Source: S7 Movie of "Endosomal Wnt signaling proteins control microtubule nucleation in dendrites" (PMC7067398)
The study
The authors work on sensory neurons in the body wall of living, whole-mounted third-instar Drosophila larvae, mainly the class I dendritic arborization neuron ddaE. They ask how microtubule nucleation is organized in dendrites, and test Wnt signaling proteins, including the receptor frizzled (fz).

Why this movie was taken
It is one of a set of live movies pairing EB1, which marks the growing plus ends of microtubules as moving comets, with another tagged protein. Here the neuron expresses UAS-EB1-GFP and UAS-fz-eGFP, so both appear in the same green channel and must be told apart by behavior. (The label and caption say EB1-GFP; a figure legend for a matching example says EB1-TagRFPT.) Single panel, part of a dendrite with branch points. Confocal (Zeiss LSM800), one frame per second; the printed clock runs from 0 to 207 s. No scale bar is seen or stated. Colored arrows added by the authors may appear.

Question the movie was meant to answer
Where in this stretch of dendrite do EB1 comets appear, and what relation, if any, do they have to fz signal?

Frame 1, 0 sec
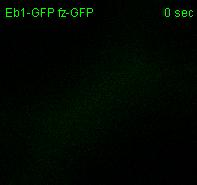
A ddaE neuron in the larval body wall holds its dendrites open with microtubules, which must be renewed locally because the dendrite is long and the centrosome does not supply them. In Drosophila dendrites most microtubules are known to lie with their plus ends toward the cell body, and the nucleator γ-tubulin is known to concentrate at branch points. EB1 binds only the growing plus end, so a new or regrowing microtubule should appear as a comet that glides steadily along the shaft. Frizzled is a seven-pass membrane receptor carried in the plasma membrane and in vesicles. Its signal should be a steady membrane outline or puncta that either sit still or move in motor-driven runs. Because both share one channel, only behaviour can separate them. The experiment asks whether comets start at places that hold Frizzled, particularly branch points.

At 0 s the neuron gives only a faint, diffuse band running obliquely, with no sharp membrane edge, punctum, comet or definable branch point. The dendrite is probably out of focus, so this haze says nothing about whether microtubules are growing or where Frizzled sits. Compression makes the fine texture unreliable, and a single frame cannot show growth direction.

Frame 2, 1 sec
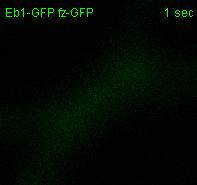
The dendrite now shows its architecture: a shaft links two probable branch points, with a fainter process leaving the upper junction in each of two directions and two more leaving the lower one. Those forks could not be made out a second earlier. The whole arbor brightened together within one second, far too fast for new EB1 or Frizzled to be made or delivered, so the neuron is most likely just coming into focus.

The signal is somewhat stronger at both junctions than along the shaft between them. Frizzled may be concentrated at these forks, but a fork also holds more cytoplasm and membrane, and so more soluble EB1 and surface Frizzled, and blur would add overlapping branches together. A sharp punctum that stays put would favour a Frizzled pool. No comet can be followed yet, so microtubule growth and its direction remain unknown.

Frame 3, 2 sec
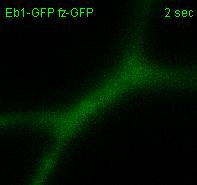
The dendrite's two forks are now plain: a shaft joins them, and two further processes leave each one. The whole stretch sharpened and brightened again within a second, which supports focus settling rather than any change in protein level.

The sharper view weakens my earlier suggestion of Frizzled enrichment at the forks, because the shaft just beside the lower fork is now at least as bright as either junction. The signal fills the dendrite's width without a clear membrane outline. That fits soluble EB1 in the cytoplasm, though surface Frizzled blurred across so thin a process would look similar.

Two slightly brighter stretches stand out, one in the shaft near the lower fork and one in the process descending from it. Either could be a growing plus end loaded with EB1, a Frizzled-bearing vesicle, or just a better-focused segment. Steady gliding over the next few seconds would favour a comet; so far no microtubule growth can be claimed.

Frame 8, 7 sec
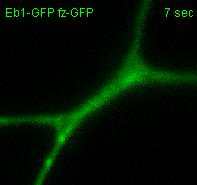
The neuron now shows its first compact accumulations of EB1 or Frizzled: two puncta in the descending process, one just beyond the lower fork and one farther along. The farther punctum lies where that process was already brighter at 2 s, so it has barely moved in 5 s. In a companion movie of EB1 alone, dendritic comets covered about 0.4-0.5 micrometre in that time, so this weakens the comet reading and favours a stationary Frizzled-bearing punctum, though a paused microtubule end or a local swelling is possible. The punctum nearer the fork cannot be traced back securely, so it could be either protein.

In the shaft, a faint brightening seems to advance from the middle at 4-5 s to the entrance of the upper fork at 7 s. It is a first hint of a growing plus end, but the dendrite was blurred until 7 s, and changing focus could look the same. A signal that may be moving gives no support to a fixed Frizzled pool at that fork. My idea that focus was settling was premature: the dendrite blurred again before sharpening abruptly at 7 s, perhaps because the living larva moved. No microtubule growth can yet be claimed.

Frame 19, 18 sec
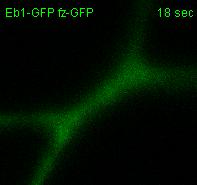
A growing microtubule end may now be moving through the shaft. A broad EB1-like accumulation appears mid-shaft by about 11 s, becomes compact by 14 s, and is still faintly visible at 18 s, having crept toward the upper fork. Slow, one-way movement suits a comet better than a vesicle run, but the dendrite's repeated drift through focus makes the track tentative. Without knowing which way the cell body lies, its heading cannot be called plus-end-in or plus-end-out. I may have dismissed the 2 s shaft brightening too quickly, although it cannot be linked to this one.

The two puncta beyond the lower fork hold their places through 16 s, and both fade at 18 s as the whole dendrite blurs. This strengthens the case for anchored Frizzled, perhaps in the membrane or docked vesicles. The bright spot at the upper fork's entrance moves into the fork by 8-10 s and fades by 11 s, which fits a growing end passing in and losing its EB1 better than a held Frizzled pool. No comet is seen starting at a Frizzled site.

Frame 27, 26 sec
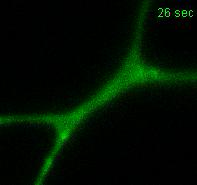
A growing microtubule end may have crossed the upper fork and entered its side process, so the shaft comet I suspected at 18 s is still possible. The shaft accumulation hardly moves from 19 to 21 s, then leaves the shaft as the dendrite blurs at 22-24 s. Over the same seconds signal gathers in the upper fork. It extends into the neighbouring side process at 25 s and resolves into two spots at 26 s, one in the fork and one at the mouth of that process. The outer spot lies ahead on the same path, as expected of an EB1 comet that has passed through. The blur breaks the track, however, and a comet newly started in the fork would look the same. The inner spot could be a Frizzled pool, which should stay put.

The two puncta beyond the lower fork return at the same places each time focus recovers, now for almost 20 s, which fits anchored Frizzled better than growing ends. One sharp frame cannot show nucleation.

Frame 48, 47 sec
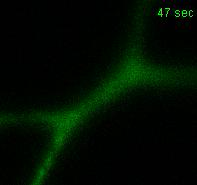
A growing microtubule end probably leaves the upper fork along its side process. The outer spot of 26 s glides steadily outward until 33 s and is then too faint to follow, while the inner spot stays inside the fork, sharp again at 40 s. Steady one-way travel suits an EB1 comet, and staying put suits a Frizzled pool. Because signal had approached along the shaft, the comet may have passed that pool rather than started at it.

A second plus end probably arrives along the descending process. An accumulation enters at its far end at 41 s and advances toward the lower fork through 46 s, so both travellers head the same way through the dendrite.

The punctum just beyond the lower fork stays put to about 35 s, slips a short way outward at 36-38 s, and stops again. Its farther neighbour does not move, so this is not a shift of the whole dendrite. A brief backward step suits a Frizzled vesicle better than a growing end.

At 40 s, when focus is best, the lower fork shows brighter margins around a dimmer middle, suggesting surface Frizzled, or microtubules or vesicles along the margins. No nucleation is shown.

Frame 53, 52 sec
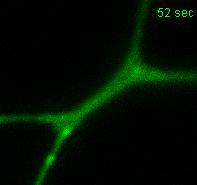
The punctum just beyond the lower fork reverses, so it is probably a Frizzled vesicle rather than a growing microtubule end. Having slipped outward at 36-38 s, it advances step by step to the fork's edge from 49 to 52 s, while the farther punctum stays nearly still. It lies in the same place before and after the blur at 47-48 s, so it is probably one object. A plus end keeps its EB1 only while growing one way, whereas a motor-driven vesicle can go either way.

A weaker spot leaves the lower fork at 49-50 s and moves out along the other side process by 52 s. It could be an EB1 comet or a small vesicle, and its start is hidden by the blur. It heads away from the fork, against the general direction of the earlier travellers.

The traveller in the descending process is no longer separate by 50 s and has probably reached the farther punctum, which lay on its path. The spot inside the upper fork keeps its place, supporting a local Frizzled pool. Whether any of these comets points toward the cell body remains unknown, and no nucleation at Frizzled is shown.

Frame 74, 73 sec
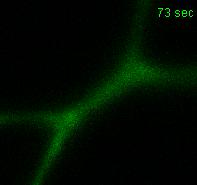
A Frizzled vesicle probably runs up the shaft and back again. The punctum at the lower fork's edge hardly moves from 52 to 55 s, crosses the fork at 57-58 s and gets almost halfway along the shaft by 62 s. It then slips back, pauses from about 65 to 69 s, and returns to the fork by 73 s. It can be followed almost every second, so this is one object that reversed. A plus end cannot carry EB1 backward, so motor-driven cargo fits and a comet does not.

A weaker accumulation separates from the farther punctum at 54 s and glides steadily to the lower fork by 61 s, where it is lost. It is probably an EB1 comet. It may have started at that punctum, or be the traveller that reached it at about 50 s. The spot in the other side process keeps moving outward and nears the edge of view by 57-60 s.

The farther punctum shifts a short way toward the fork at 61-66 s and stops, so it is held rather than permanently anchored. At 62 s the lower fork again shows bright margins around a dim middle, fitting surface Frizzled or microtubules along its edges. Nucleation at Frizzled is not shown.

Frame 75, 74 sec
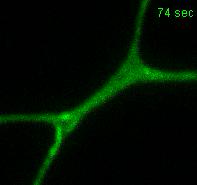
The Frizzled vesicle that turned back in the shaft probably now sits in the lower fork, on the side where the other side process joins. It had been followed back to the fork by 73 s, when the blurred fork was already brightest nearby, and a compact accumulation stands there as focus returns. It is therefore unlikely to be a comet made in that second.

The fork's dim middle returns, as at 40 and 62 s, so it is probably real. Its rim is uneven, and the shaft shows no bright edges, so surface Frizzled alone explains it poorly; microtubules or vesicles routed along the margins, or an organelle excluding EB1, fit as well.

The descending process carries a bright streak at its mouth, perhaps a comet nearing the fork, and farther out the punctum at the place it took up by 66 s.

The spot that had stayed inside the upper fork since 26 s is missing, and a spot stands instead at the mouth of its side process. The long-held Frizzled pool may have been released outward, or a comet may be leaving as the pool is lost from view. Nucleation is still not shown.

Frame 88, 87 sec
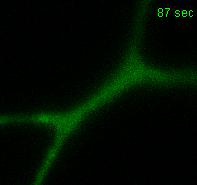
Frizzled is probably being carried back and forth around the lower fork, rather than a microtubule growing out of it. The accumulation at the side-process corner at 75-76 s lies deeper in the fork at 78-82 s, then moves out to the mouth of that process by 85-86 s. The punctum in the descending process does not move, so this is not a shift of the dendrite. The same object appears to have reversed in the shaft and now changes heading again, as motor-driven cargo can and a plus end cannot. The streak from the descending process reaches the fork's inner corner by 76 s and a second, weaker spot stands there at 79-80 s, so the two could exchange identity.

At the upper fork, the spot at the mouth of the side process moves outward from 75 s, speeds up, and reaches the edge of view at 80 s. The fork is left without the spot it had held for more than 40 s. This suits release of a Frizzled vesicle, though a fast comet is not excluded. Nucleation is not shown at either fork.

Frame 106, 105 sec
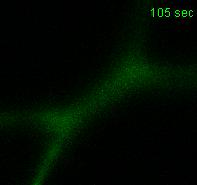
Frizzled probably keeps shuttling at the lower fork. The accumulation lies at the side process's mouth at 88 s, back at the fork's corner from 90 to 97 s, and out toward the mouth again by 99-102 s. The dendrite is sharp at both 88 and 95 s, so the difference between those positions is real travel and not changing focus; the last outward move, seen as focus fades, is less certain. An EB1 comet would not come back, so this also counts against my earlier idea of a microtubule growing out at 74-87 s.

A second, weaker spot runs down the shaft toward the lower fork, from 88 s, and merges with the signal there by about 92 s. It travels against the earlier comets in the shaft and quickly, so it is probably another vesicle, though a microtubule of the opposite orientation is possible.

The descending-process punctum stays nearly still, fitting held Frizzled. A weak spot just beyond it at 97 s seems to close on it by 100 s. Blur at 103-105 s hides the rest, and no comet is shown starting at Frizzled.

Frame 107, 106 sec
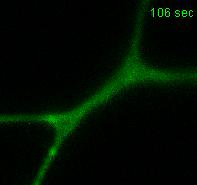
The lower fork's travelling accumulation is probably now at the mouth of the side process, farther out than the corner it occupied from 90 to 97 s and close to where it was heading before the blur. This fits a Frizzled vesicle that shuttles through the fork better than a fixed Frizzled site. It reappears as focus returns within one second, so it was probably hidden by the blur at 105 s rather than newly made. A fresh EB1 comet crossing the same place would look identical in one frame.

The descending process also carries a compact punctum a short way beyond the fork. It stands at the position that its punctum has held since about 66 s, so it is probably the same held Frizzled.

The upper fork and shaft fill almost evenly, with no distinct spot, as expected if the spot once held in that fork left at 74-80 s. The lower fork's middle is only slightly dim. No microtubule growth or nucleation is shown.

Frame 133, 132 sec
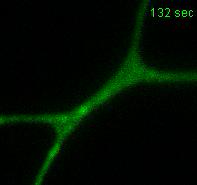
A Frizzled vesicle probably passes from the mouth of the side process through the lower fork into the shaft and docks there. It moves in even steps from 106 to 119 s, slows, and from about 125 to 132 s nearly stops while staying compact. EB1 normally leaves an end that stops growing, and this object appears to have reversed several times, so a comet is unlikely. The fork's corner empties behind it, so there was no fixed site.

Two weaker accumulations move toward the fork along the descending process, past a punctum that does not move. One is clear of the punctum by about 112 s, reaches the fork's edge at 119-121 s, follows the inner margin, and stops at the side-process corner by about 126 s. Starting beside a held Frizzled punctum would suit a new comet, but it persists after stopping, so it may be a small vesicle. The other enters at the far end by about 110 s and reaches the punctum at 126-128 s. Its steady, one-way travel suits an EB1 comet. No comet is shown starting at Frizzled.

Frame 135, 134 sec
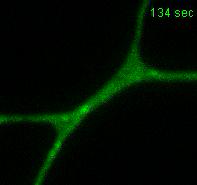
A growing microtubule end is probably moving past the held punctum in the descending process and on toward the lower fork. The elongated accumulation there resolves into two parts at 134 s: one at the punctum's usual place, the other ahead of it on the fork side. Since a traveller reached the punctum a few seconds earlier, it has probably passed through; a comet starting at the punctum as it arrived cannot be excluded.

The shaft punctum has stayed almost stationary and compact for about 9 s, so a docked Frizzled vesicle remains the likelier reading. Very slow growth is not excluded.

A compact spot stands out at 134 s in the mouth of the upper fork's side process. A weaker spot has been visible at the same place in sharp seconds since about 110 s, so this is probably a fixed accumulation coming into better focus, not a new comet. A weak spot where the lower fork meets its side process, clearest at 133 s, does not advance. No comet is shown starting at Frizzled.

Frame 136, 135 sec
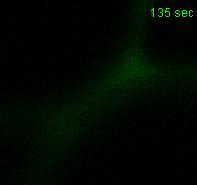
The dendrite has probably moved out of focus, most likely because the living larva shifted in depth, so no change in its microtubules or Frizzled can be read from this second. Both forks and all their processes dim and widen together. EB1 does leave a plus end within seconds when growth stops, but that would remove comets and leave the soluble EB1 filling a sharp shaft, which is not what happens here.

The compact shaft punctum, the held punctum and the traveller ahead of it in the descending process, and the fixed spot at the mouth of the upper fork's side process all become untraceable, so none can be identified further here. The upper fork remains the brightest part of the haze. It is the thickest part of this stretch, and may lie nearer the focal plane, so this does not show Frizzled enrichment there.

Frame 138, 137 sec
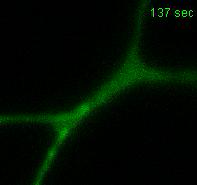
A microtubule plus end probably reaches the lower fork. As focus recovers over 136-137 s, three compact accumulations return. The shaft punctum and the held punctum in the descending process are at their old places, while the third, which lay just ahead of the held punctum at 134 s, is now at the fork's edge. Only one has moved, so a shift of the dendrite does not explain it, and the heading continues that of the traveller seen before the blur. The blur broke the track, so a small vesicle, or another object, is possible.

The return of all three supports movement of the larva, not loss of EB1 from growing ends, as the cause of the dimming at 135 s. Persistence of the shaft punctum fits a docked Frizzled vesicle better than a growing plus end.

The mouth of the upper fork's side process has only a weak, diffuse brightening, but that fork is still less sharply focused, so its fixed spot could be missed. No comet is seen starting at Frizzled.

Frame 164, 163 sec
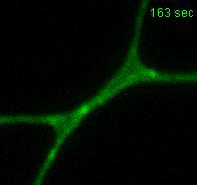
A microtubule plus end probably grows from the descending process through the lower fork, along the shaft and into the upper fork's side process, past a Frizzled-like punctum that stays put. The spot at the fork's edge at 137 s merges with the shaft punctum at 141-144 s and emerges ahead of it by 146 s. It becomes long and dim at 149-152 s, sharpens again near the upper fork from 154 s, enters that fork by 158-159 s and stands at its side process's mouth at 162-163 s. It goes only one way and takes roughly 20 s from fork to fork, as expected of an EB1 comet and unlike the reversing vesicle. The mouth also holds a weak fixed spot, but this signal is brighter and arrives step by step from the fork, so the fixed spot alone does not explain it.

The shaft punctum only wobbles about its place through 163 s, which fits a docked Frizzled vesicle. The comet passing it shows a shared route, not nucleation there.

The descending-process punctum stays nearly still. A weak accumulation persists at the lower fork's side-process corner, where one stopped at about 126 s, shifting slightly outward by 150 s.

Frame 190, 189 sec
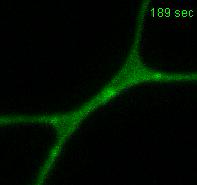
A microtubule probably starts growing at the slow shaft punctum, the best candidate so far for a comet arising at Frizzled. The earlier comet leaves view along the upper fork's side process by about 171 s. The punctum then creeps toward the upper fork, single until 178 s. At 179 s it lengthens on its leading side, and by 180-181 s a second accumulation separates. This runs steadily along the fork's margin, enters the upper fork by 183-185 s and reaches its side process by 187-188 s, where it overlaps the weak fixed spot. It moves about four times as fast as the punctum in the same seconds, as expected for an EB1 comet leaving a slower Frizzled vesicle.

No traveller approaches through the lower fork or shaft just before 179 s, unlike at 137-146 s, so a passing comet is unlikely. Regrowth of an existing microtubule or a dividing vesicle remains possible. The authors' first arrow marks the punctum at 175-178 s and the second follows the leading signal at 179-184 s. In captions of companion movies such arrows mark an endosome or protein punctum and then plus-end growth.

The punctum itself advances, so it is not permanently docked, while the descending-process punctum stays nearly still.

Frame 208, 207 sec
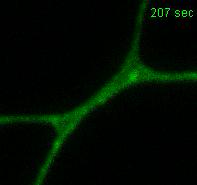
Frizzled is probably delivered to the upper fork in the vesicle that the comet left behind. The shaft punctum creeps until 190 s, covers the rest of the shaft by about 194 s, then stays inside that fork through 207 s, apart from the blur at 201 s. A run followed by about 13 s of stalling while still compact suits a motor-driven vesicle that docks. Its run is about as fast as the comet, so speed alone does not separate them. But the signal that left it at 179-181 s kept an even pace, moves on outward in the side process from 190 to 192 s, and fades at 193 s, as EB1 does when growth stops.

The weak fixed spot at the side process's mouth remains. From 198-199 s a brighter spot leaves it, glides outward and reaches the edge of view by 205-206 s. This is probably another EB1 comet. No traveller reaches it from the fork after 193 s, so it may have started there or regrown from the end that had just stopped. The vesicle stalled in the fork did not launch it, and whether the fixed spot holds Frizzled is unknown.

The descending-process punctum creeps toward the lower fork. The movie ends with nucleation at a Frizzled vesicle well supported at 178-181 s but unproven in one shared channel.

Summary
The ddaE neuron must renew its dendritic microtubules locally. EB1 marks each growing plus end, while Frizzled rides in the plasma membrane and in puncta, some of which are known to be Rab5 endosomes in these dendrites (PMC11703082). Throughout the movie the dendrite keeps its shape: a shaft joins two forks, each with two further processes. Only its compact accumulations change, and two behaviours stand out. The first is held or reversing, as expected of Frizzled. One punctum in the descending process stays in place for most of the movie, with one short shift at 61-66 s. Another, first just beyond the lower fork, runs into the shaft by 62 s, returns to the fork by 73 s, shuttles at its side-process corner until about 106 s, re-enters the shaft by 123 s, stalls, then creeps from about 171 s, runs into the upper fork by 194 s and stays there. It is probably one vesicle, though blur at 103-105 s leaves some doubt. The second behaviour is steady and one-way, as expected of EB1 comets: outward from the upper fork (26-33 s), along the descending process (41-46 and 54-61 s), through the whole stretch (about 110-171 s), from the shaft vesicle (179-193 s), and from a weak fixed spot in the upper fork's side process (198-206 s). Whole-arbor dimming, as at 0, 105 and 135 s, is focus loss, probably from larval movement.

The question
The movie answers this partly. Probable comets appear in the shaft, the descending process and the upper fork's side process. The best link to Frizzled is at 178-181 s: the single slow shaft punctum lengthens on its upper-fork side, a second accumulation separates, and it runs about four times as fast through the upper fork into the side process. Nothing is seen approaching beforehand. The authors' arrows mark the punctum and then follow the leading signal. This fits a comet starting at a Frizzled vesicle in the shaft, between branch points, but regrowth of an existing microtubule or a dividing vesicle is possible. The signal at 137-171 s only passes the same punctum, so being together is not enough to show nucleation. Nearly all the probable comets head from the lower fork toward the upper fork's side process. If most plus ends here point toward the cell body, as known for ddaE dendrites (PMC11703082), the cell body lies that way, but it is out of view. One weaker traveller leaves the lower fork the opposite way at 49-60 s. The shared channel leaves protein identity, and so nucleation, unproven.

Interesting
1. One Frizzled-like vesicle shuttles both ways, stalls in the shaft, apparently launches a comet, then stalls in the upper fork (194-207 s). Forks may capture such vesicles and so stock branch points with nucleation sites. I am fairly sure of the movement, less of capture. Two-colour imaging with Rab5, plus dwell times at forks versus shafts and motor knockdown, would test it.

2. The lower fork has a dim middle with brighter margins at 40, 62 and 74 s. An organelle may exclude EB1 there, or microtubules may follow the edges. The dimness is probably real, but its cause is a guess. Mitochondrial or ER markers with a tubulin label and super-resolution imaging would help.

3. A weak spot stays at the mouth of the upper fork's side process from about 110 s. Comets cross it at 163 and 188 s, and another leaves it at 198-199 s with no traveller seen arriving. It could be a recurrent growth site or a pause site. My confidence is moderate for the comet, low for nucleation. Kymographs from focus-corrected two-colour stacks, with and without γ-tubulin, could separate these.

